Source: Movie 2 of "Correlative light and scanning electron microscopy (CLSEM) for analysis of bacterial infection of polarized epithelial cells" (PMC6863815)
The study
The authors grow polarized epithelial cell layers on gold mesh grids, film them live while bacterial pathogens are added, then fix them and find the same cells again by scanning electron microscopy to inspect the apical surface.

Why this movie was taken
It is a close-up of one host cell in a layer of MDCK (canine kidney) cells infected on the microscope stage with wild-type Salmonella enterica serovar Typhimurium. The host cells express Lifeact-eGFP (green), which binds F-actin; the bacteria express mCherry (red). Single panel, spinning disc confocal microscopy, 25.43 s between frames, 40 frames, about 17 min in all. The printed clock (min:sec) runs from 00:00 to 16:31. Scale bar 5 µm. The layer was chemically fixed 17 min post infection; the paper does not say whether any of the fixation step falls within this clip.

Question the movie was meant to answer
How do the bacteria and the host cell's F-actin behave over time when the two meet, and where in the field does anything change?

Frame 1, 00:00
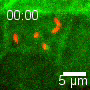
An MDCK layer is a sheet of polarized epithelial cells, with F-actin bundled in apical microvilli and in a belt along the cell-cell junctions. Lifeact-eGFP reports that actin, and mCherry marks the Salmonella. From other work, Salmonella that docks on the apical surface uses its SPI1 type III secretion system to inject effectors. SopE2, SopB and, in strains that carry it, SopE drive activation of Rac1 and Cdc42, so Arp2/3 builds branched actin under the membrane, while SipA and SipC help nucleate and stabilize filaments. The membrane then rises in ruffles that engulf the bacterium. The experiment asks where and when the host cell makes that response, and whether every bacterium provokes it.

The picture under the 00:00 clock cannot show how the encounter starts, because it is the same image as the one at 12:42, noise included. Its five bacteria, two of them end to end, and the faint Lifeact fringe beside one of them belong to that moment and say nothing about early attachment. What it does show is the setting: one cell outlined by faint Lifeact lines, probably its junctions with its neighbours, and along one side a brighter neighbour with a strong band at the shared border. In the wider film of the same layer, the opening picture has no bacteria on this cell.

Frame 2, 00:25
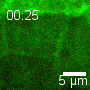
The host cell is at rest and uninfected here: no mCherry-labelled rod lies on it at 00:25, which makes this the first picture that can serve as its baseline. Lifeact is weak and even across the apical surface, as expected if it reports short microvilli and cortical actin too fine to resolve, and it is gathered into faint lines along the cell's borders. The strong band along one side belongs to a brighter neighbour and their shared border, so it reflects that cell's expression and junctional actin rather than a response to bacteria.

Bacteria may still be sampling the surface unseen. In HeLa cultures, Salmonella swims along the cell surface at about 30 µm/s for only a few seconds before stopping or leaving (PMC3406100), so a swimmer could cross this cell many times between pictures taken 25 s apart. Nothing here has left a lasting mark on the host's actin, so any later patch can be judged against this even background.

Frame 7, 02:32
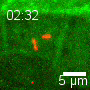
Salmonella now begins to hold on to this cell. The surface stays bare until 01:16; a body roughly 3 µm long arrives by 01:41 and stays; its midpoint hardly moves, but it pivots by nearly 30° by 02:32. Its two segments persist as it turns, so it is probably a dividing rod. A second, 2 µm rod arrives by 02:07, then turns and shifts about half a micrometre. A third, seen only at 02:07 near the cell's border, has gone by the next frame, so some contacts last less than a minute.

Staying put while turning suggests loose tethering, probably through few contacts, with flagella or fluid supplying the torque. In other work on polarized MDCK cells, the giant adhesin SiiE makes the first contact with the apical membrane and lets the SPI1 system reach it (PMC6272769). The host shows no Lifeact build-up around either rod, so adhesion precedes any detectable actin response; whether effectors have been injected cannot be seen.

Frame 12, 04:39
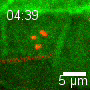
The two tethered Salmonella stay on the cell, and the longer one now comes apart. Its two segments stay joined until 03:48; by 04:14 they are separate profiles, with centres about 2.3 µm apart instead of 1.4, and they remain apart at 04:39. This fits daughter cells completing separation, supporting the dividing-rod reading, though two bacteria lying end to end could also part this way. Each profile is about 1.1-1.5 µm long, close to half the original 3 µm body, so little tilting out of the plane is needed to explain their size.

The other rod swings from lying flat across the field to steep by 03:48, then back, and its centre jumps about 1.7 µm between 03:48 and 04:14. Such reversals suggest a loose tether rather than firm docking, and so large a step suggests that its contact slips or is broken and remade. Other bacteria still pass: one appears near the bright actin band only at 03:48, and an mCherry trail at least 11 µm long at 04:39 is probably a swimmer crossing during the exposure.

The host still builds no lasting Lifeact patch around the held bacteria, about three minutes after the first attached.

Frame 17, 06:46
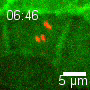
The Salmonella keep exploring the surface of this cell without docking firmly. One member of the separated pair swings back about 2 µm while its partner hardly moves; by 05:30 their centres are 1.4 µm apart again, and they then stay close, ending side by side. Lying parallel with a gap between them, they are two separate bacteria, not one rod. Their reunion suggests that both are loosely tethered to the same patch, or still linked by something unseen, such as flagella; the widening at 04:14 was not a lasting departure.

The third rod wanders, turning sharply by 05:30, then moving toward the bright actin band. Its net shift of about 2 µm, roughly its own length, is hard to explain by pivoting about one fixed contact, so it probably releases and rebinds. Another bacterium passes through only at 05:05.

The host's F-actin remains at background around all three. Five minutes after the first arrival, staying nearby has not been enough to trigger ruffling.

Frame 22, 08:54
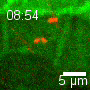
The Salmonella stay tethered but still have not docked firmly, and the two kinds of contact now look different. The close pair keeps its centres about 1.3-1.5 µm apart in every frame and shifts together by less than half a micrometre, yet by 08:54 its members tilt in opposite directions. Each therefore probably pivots on its own nearly fixed contact, although a flexible link between them remains possible. The third rod reorients strongly from frame to frame while creeping about 1.6 µm, until it lies beside the bright actin band, as expected if weak contacts break and re-form under flagellar torque.

Faint dotted mCherry trails at 08:03, 08:28 and 08:54 are probably swimmers still sampling the surface.

The host adds no Lifeact patch around any held bacterium, seven minutes after the first arrived. Perhaps injection has not begun; in other work, SPI1 expression also varies between bacteria, so some may be unable to trigger ruffles.

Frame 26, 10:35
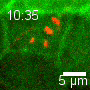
The loosely held Salmonella are losing their pairing, and a newcomer has landed among them. The close pair widens from about 1.5 µm between centres to 2.2 µm by 09:19 and 3.1 µm by 10:10, and is still that far apart at 10:35. Each member has shifted by about 1 µm, so the earlier idea that each pivots on a nearly fixed contact no longer holds; their contacts probably slip or break and re-form. The wider gap also argues against a short link between them, although a long flagellar one is possible. The rod beside the bright actin band keeps turning through large angles but moves only about half a micrometre overall.

A fourth rod, about 2 µm long, appears between that rod and the pair at 10:35. Its sharp, solid outline shows that it paused, unlike the swimmers leaving dotted trails at 09:19 and 10:35, but one frame cannot show whether it is attached.

The host still assembles no Lifeact patch beneath any of them, nearly nine minutes after the first arrival.

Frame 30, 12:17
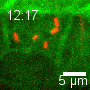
The Salmonella are settling, and the newcomer proves to be a real arrival. It turns and slides about 1 µm by 11:01, then stays within about half a micrometre with nearly the same tilt from 11:26. It lies end to end with the rod beside the bright actin band, so that by 12:17 the two look like one bent body, but their separate histories show that they are two bacteria.

That neighbouring rod now turns gradually rather than swinging widely, and one member of the former pair keeps its place and tilt. Both probably have more contacts or less flagellar torque, though this does not prove docking. The pair's other member still turns and shifts; their centres remain about 2.8 µm apart.

Visitors keep coming: one rod appears only at 11:01, a trail at 12:17 is probably a swimmer, and a fifth rod has just appeared, its attachment unknown.

The host still shows no Lifeact patch around any held bacterium, so steadier adhesion has not yet brought detectable ruffling.

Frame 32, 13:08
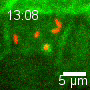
The host cell now makes its first convincing actin response, and makes it beneath just one Salmonella. The lower member of the former pair, lying about 2 µm from the border with a dimmer neighbour, gains a Lifeact fringe along one side by 12:42. By 13:08 the signal is much stronger, overlaps the bacterium and spreads around it as a patch roughly 2 µm wide. The fringe persists and grows while the bacterium moves only about half a micrometre, so bacterial movement between exposures is an unlikely explanation. F-actin is probably assembling there as a young ruffle, fitting effector injection and local Rac1/Cdc42-Arp2/3 activation, which this movie cannot show directly.

The response comes about 11 minutes after the pair arrived but builds within 50 s, suggesting that firm docking or injection, rather than actin assembly, was the slow step.

The former partner, still turning about 3 µm away, the end-to-end rods and the fifth rod, now held in place, have no comparable patch. The signal therefore appears to stay local to one contact.

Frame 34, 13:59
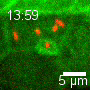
The host cell is enlarging its response into what is probably a membrane ruffle around the one triggering Salmonella. The Lifeact patch grows from about 2 µm wide at 13:08 to just under 4 µm at 13:33 and 5 µm at 13:59, so each end advances roughly 1.6 µm per minute along its long axis, and the edge about 1.1 µm per minute on average, while the bacterium shifts only half a micrometre. The actin no longer sits mainly on the bacterium: it forms an uneven ring, strongest on the side away from the other bacteria. The optical section may be cutting ruffle walls rising around it, or assembly may be moving outward as central actin disassembles. Spread well beyond the contact fits effectors or active Rac1/Cdc42 diffusing from the injection site; engulfment is not yet shown.

The former partner still turns, about 1 µm beyond the ruffle's edge, and the end-to-end rods change their angle, confirming two independently held bacteria. The fifth rod shifts about half a micrometre. None gains its own patch, so triggering remains specific to one contact.

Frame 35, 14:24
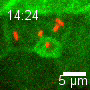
The host cell is closing its actin response into a more complete ring around the triggering Salmonella, and spreading it as fast as before. Lifeact has strengthened on the side facing the other bacteria, which was the weak side at 13:59, and the ring now measures about 6 by 5 µm. Growth has turned to the short axis, where each side gains about 0.65 µm in 25 s against 0.3 µm at the long ends; the enclosed area rises from about 14 to 21 µm², so assembly is rounding out the ruffle rather than slackening. The bacterium stays put, off-centre beside a Lifeact-poor hollow. This fits an optical section through ruffle walls rising around it, though loss of central actin as assembly moves outward remains possible; neither shows that the bacterium is enclosed.

The former partner turns and moves about 0.7 µm toward the ruffle, and one end now meets its growing edge. In other work, Salmonella swimming near the surface stops and docks at ruffles, so several can enter together (PMC3406100), but contact here could be chance. The end-to-end rods change little, the fifth rod stays in place, and none has its own patch.

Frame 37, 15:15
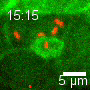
The host cell keeps expanding its ruffle, now more slowly and mostly in one direction, while the rest of its surface loses Lifeact. The ring widens from about 6 to 7 µm along its long axis and gains little across it, so each end advances roughly 0.6 µm per minute, against about 1.6 µm per minute early on. Over the same 50 s the signal across the host's remaining apical surface falls to roughly 10-15% below its level before the ruffle, and the lines at two of its borders fade, whereas neighbouring cells stay constant; general bleaching or a focus change across the field would not stop at this cell's outline. In other work on Lifeact-expressing MDCK cells, ruffles consume G-actin while microvilli collapse (PMC10018140). The same process would fit here, though a local change in surface height could also dim one plane.

The triggering Salmonella stays in the plane, off-centre and almost still, so enclosure is not yet shown. The former partner swings to lie along the ruffle's outer edge. The newcomer in the end-to-end pair moves about 0.7 µm toward the ruffle and separates from its neighbour, ending less than 1 µm from the rim; capture or chance could explain this. The fifth rod only turns, and no other bacterium raises its own patch.

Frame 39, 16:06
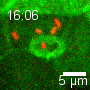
The host cell's ruffle takes on a cup-like outline in this plane, though nothing shows it closing. The Lifeact ring grows from about 7 to 7.8 µm along its long axis, so each end advances only about 0.5 µm per minute. Meanwhile the hollow beside the triggering Salmonella darkens into a sharply bounded gap by 16:06, and the rim strengthens on the side away from the other bacteria. This fits raised walls around a membrane floor or fluid-filled space, as in the macropinocytosis-like uptake known from other work; local actin disassembly could look the same. The rim now reaches about 1 µm past the former borders with two neighbours, so the walls probably lean out over those cells, unless the ruffle has pushed the junctions aside. The rest of the host's surface remains dimmer than before the ruffle.

The triggering bacterium shifts about 0.6 µm and stays in the plane, so enclosure remains unproven. The former partner moves off by about 1 µm as the rim advances, weakening the earlier idea that the ruffle was capturing it; it may have been nudged or simply wandered. The newcomer stays near the rim while its neighbour pivots back toward end-to-end contact. The fifth rod barely moves, and none gains its own patch.

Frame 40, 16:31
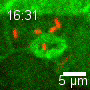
The host cell is still remodelling its ruffle as the clip ends. The Lifeact ring reaches about 8 by 5.5 µm, within half a micrometre of its last size, while the wall farthest from the other bacteria thickens inward and narrows the hollow. The walls may be folding over, or actin may be filling in. The sharply bounded gap at 16:06 has not deepened further, so it may have been one moment in a shifting fold rather than a settled cup. The triggering Salmonella moves only about 0.3 µm and still lies within the ring, with no visible closure over it. Lifeact over the rest of this cell has not recovered, so its actin is still redistributed toward one site.

The newcomer swings toward lying flat and meets its neighbour end to end again, the fifth rod turns, and a dotted trail is probably another swimmer. This continuing motion gives no sign that fixation has taken hold. Nearly four minutes after the first actin signal, only one of five held bacteria has provoked a ruffle, so lasting adhesion alone was not sufficient within this clip.

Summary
Salmonella samples the apical surface of the MDCK cell through loose contacts, and firmer contact may let it inject SPI1 effectors that, from other work, switch on Rac1/Cdc42 and Arp2/3 to raise an actin ruffle. The cell is bare at 00:25, and the first lasting arrivals come at 01:41-02:07. A probable dividing rod separates by 04:14, while the held bacteria turn and shift for minutes and swimmers pass. Two more are held from 10:35 and 12:17. Lifeact appears beside one member of the separated pair at 12:42, forms a patch by 13:08 and opens into a ring of about 8 by 5.5 µm by 16:31, with the bacterium inside but not visibly enclosed. As the ring grows, Lifeact over the rest of this cell falls by roughly 10-15%, while neighbouring cells do not change.

The picture under 00:00 is the same image as the one at 12:42, so it is no evidence for the start.

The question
The movie answers this partly: clearly for when and where F-actin changes, not for mechanism or uptake. The host's Lifeact signal shows no lasting build-up around held bacteria at 04:39 or 12:17. Between 12:42 and 13:08, actin builds around one bacterium, about 2 µm from a border of the cell, then spreads as a ring (14:24, 16:31) that comes to overlap the outlines of two neighbours. The other four held bacteria keep turning or shifting without patches of their own. The second change is cell-wide: from about 14:24 the host's apical signal and two of its border lines dim, while the bright neighbouring band stays constant. The bacteria thus arrive and wander first, and the host responds later at one site. A single optical plane cannot show injection, wall height or closure over the bacterium.

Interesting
1. The delay belongs to the encounter, not to the batch of bacteria. Here 11 minutes pass between the pair's arrival and the actin signal, yet in the wider film of this layer two other cells respond to bacteria present by 00:50, one by 01:16 and one by 03:23. The triggering bacterium had become steadier by 12:17, so firm docking may be the slow step, though other steady rods raised no ruffle. Confidence is low, from few events. Faster imaging of many bacteria, with SPI1 and effector-translocation reporters and SPI1 or SiiE mutants, would test this.

2. Ruffle growth slows as the cell's other actin dims. The edge advances on average about 1.1-1.2 µm per minute until 14:24, then about 0.35 µm per minute, and the host's apical Lifeact falls mainly between 14:24 and 14:50. Related work in MDCK cells links ruffles to consumption of G-actin and loss of microvilli (PMC10018140), so a shrinking actin pool could limit spread; diluted effectors, cortical tension or junctions could too. The slowing and dimming are fairly secure; their link is a guess. Separate G-actin and F-actin reporters with volumetric imaging would test it.

3. The ruffle reaches its neighbour by 14:24 but does not visibly capture it, and that bacterium moves away by 16:06. Deflection is not a general rule: in the wider film, an earlier ruffle on another cell has several bacteria at its centre by 08:54, as expected if ruffles stop passing swimmers (PMC3406100). Capture may depend on how a bacterium is already tethered, or on more time than this clip allows. Confidence is low. Tracking non-invasive mutants or beads near ruffles, followed by SEM of the same cell, would test this.

